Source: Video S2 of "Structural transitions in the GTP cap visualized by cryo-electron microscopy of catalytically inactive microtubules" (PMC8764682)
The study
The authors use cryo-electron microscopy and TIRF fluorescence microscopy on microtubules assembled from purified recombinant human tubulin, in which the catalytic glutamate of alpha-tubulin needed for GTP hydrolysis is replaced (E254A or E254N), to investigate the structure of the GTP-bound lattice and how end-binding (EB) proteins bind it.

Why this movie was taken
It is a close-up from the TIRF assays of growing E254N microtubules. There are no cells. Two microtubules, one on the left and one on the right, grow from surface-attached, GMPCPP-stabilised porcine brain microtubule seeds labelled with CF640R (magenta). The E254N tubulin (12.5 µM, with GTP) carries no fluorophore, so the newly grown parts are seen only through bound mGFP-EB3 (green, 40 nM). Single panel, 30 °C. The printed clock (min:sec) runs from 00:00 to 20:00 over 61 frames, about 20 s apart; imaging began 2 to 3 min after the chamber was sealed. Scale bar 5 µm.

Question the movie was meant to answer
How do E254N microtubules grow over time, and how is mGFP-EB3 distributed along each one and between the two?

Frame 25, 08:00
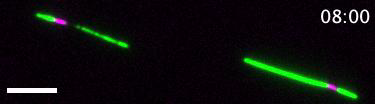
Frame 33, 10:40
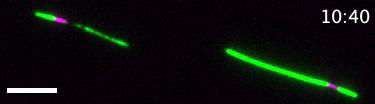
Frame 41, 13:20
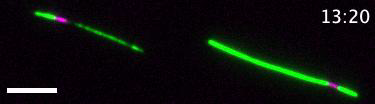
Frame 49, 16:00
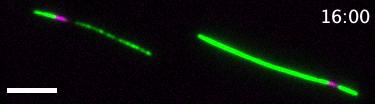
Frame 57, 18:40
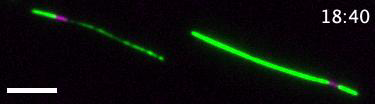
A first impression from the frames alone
The slow end stops for over 12 minutes while the other end of the same polymer keeps growing. The right slow end grows until about 07:20, then its EB3-marked tip stays within about a pixel of one place to 20:00. Over that time the fast end adds roughly 6 µm. The left slow end nearly stops over the same period. If hydrolysis is truly absent, both ends share one critical concentration, so falling tubulin should slow both in proportion. At the early slow-to-fast ratio (about 0.2), the right slow end should have added around 1 µm. The stop therefore suggests an end-specific block, a surface obstacle, EB3-free growth that cannot be seen, or residual hydrolysis giving the ends different critical concentrations. It comes a minute or so after the strong coat reaches the seed, which may be chance.

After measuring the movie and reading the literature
Slow microtubule ends stall while fast ends grow
In three movies of microtubules made from tubulin that hardly breaks down its GTP fuel, 8 of 14 slower ends had all but stopped growing by the last seven minutes, while the other end of the same filament kept growing in all seven cases where it could be tracked.

What could not be tested comes first: there is no EB3-free, wild-type, label-free or tubulin wash-in recording, so the cause of the stall is inferred.

The stop itself is real. After removing a 6-pixel drift, the right slow end grew 3-4 nm/s until about 07:25 and then 0.05 nm/s to the end, while the other end added 6.0 µm. The tip's edge looks like that of a growing tip, and no dim lattice appears beyond it.

It repeats. Over the last 6.7 minutes, 8 of 14 slow ends in three movies gained less than 0.1 µm; the other six gained 0.15-0.55 µm. The fast end kept growing in all seven of the eight where it could be followed. Stalls begin anywhere from frame 5 to 26, and S1 f, g, i and l grew again after one.

Several results go against a simple story. One filament (S1 f) keeps its slow-to-fast ratio constant at 0.11-0.12, as proportional slowing predicts. Fast ends stall too: the left one here for about three minutes, and one in S1 for about seven before running at 10 nm/s. By the same rate test, 14 of 14 slow ends but 1 of 10 usable fast ends had a four-minute near-zero window; that test favours slow ends, and with a looser limit 4 of 10 fast ends pass. Slow ends also slow as a group, so tubulin loss, ageing or light damage probably adds to the stalls.

Falling tubulin alone still cannot explain a sharp stop beside a fast end growing at 12 nm/s for seven minutes, or late restarts. A surface obstacle is excluded for one end only, which stayed stalled after its seed and tip swung 2 µm sideways; the right tip here could be pinned. Residual GDP cannot be dismissed: the paper's own table gives 14.5% GDP in these microtubules, although no clear shrinkage is seen and GDP is known to hurt plus ends more.

The best reading, at about 0.55, is an intermittent stall set by the state of each end, commoner at slow ends. The paper pictures it (Fig. 2A and 2D) but measures plus ends only. The nearest paper reports discontinuous growth in the sister mutant E254Q; the slow-end stall in E254N is what remains new, a modest extension. Label-free imaging of both ends with and without EB3, and fresh tubulin on stalled ends, would decide.

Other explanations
1. Surface obstacle: for, the right tip is very still sideways (0.11 px), and 8 of 9 stalled S1 ends tested moved only 1-4 px in total. Against, the right tip was as still while growing (0.08 px), and S1 i (1 of 9) stayed stalled after swinging 2 µm away. The test excludes a fixed obstacle for that one end only. 0.2.
2. Falling tubulin with one shared critical concentration: for, group slowing of slow ends, and fast ends also slow late in many filaments; S1 f keeps a constant ratio. Against, the right fast end ran at about 12 nm/s for 7 min after the slow end stopped; ratios in S1 d, h and j fell from 0.27, 0.42, 0.11 to about 0; late restarts. 0.06 alone; a likely contributor.
3. Residual hydrolysis or GDP at the ends: SI Fig. S1B shows 14.5±2.3% GDP in E254N microtubules, so GDP is not absent, though the authors read this as no hydrolysis. No clear shrinkage or catastrophe was seen. In GMPCPP/GDP mixtures GDP-tubulin hurts plus ends more, the opposite of this asymmetry. 0.07.
4. EB3-bright/compacted lattice, coat reaching the seed, or light damage: stalls occur at scattered times, and S1 f has a bright slow end that grew at about 1.2-1.4 nm/s. No control. 0.08.
5. EB3-free growth beyond the tip: no dim lattice or speckle found; wholly unlabelled lattice would be invisible. 0.04.

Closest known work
Nearest: PMC11893814 (2025; opened in passages). Same mutant family, seeds and EB3; reports growth abnormalities and 'discontinuous microtubule growth' for E254Q and E254Q-rich mosaics, plus-end speeds only. Left as new: long slow-end stalls in E254N beside continued growth of the other end. Its figures could not be viewed, so stalls may be pictured there.
PMC10945504 (2024; opened in passages): both ends of GMPCPP microtubules share one apparent critical concentration; no stalls in the passages read.
PMC8713758 (2021; opened in passages): some protofilaments at a growing tip stall while others elongate; plus ends, with drugs.
PMC7018511 (2020; opened in passages): wild-type slow minus-end growth and E254A; no slow-end stall in the passages read.
PMC9064298 (abstract only): steady growth with low fluctuations without hydrolysis, unlike these ends.

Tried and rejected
Drift (removed); tip frozen by compression or frame edge; hidden dim growth (none found); a field-wide event at 08:00 (right fast end unaffected); link with the coat reaching the seed (stop times scattered). Failed or replaced measurements: clipped fast tip (redone); S3 column tracker (replaced); S1 connected-mask fast tracker (replaced by hand points in a check and straightened kymographs). In a check the fast tracks of S1 b (neighbouring microtubule) and i (moved off the path) are invalid and not counted; early frames of d, g and j are noisy. S1 a's slow-end track is unreliable at the end.

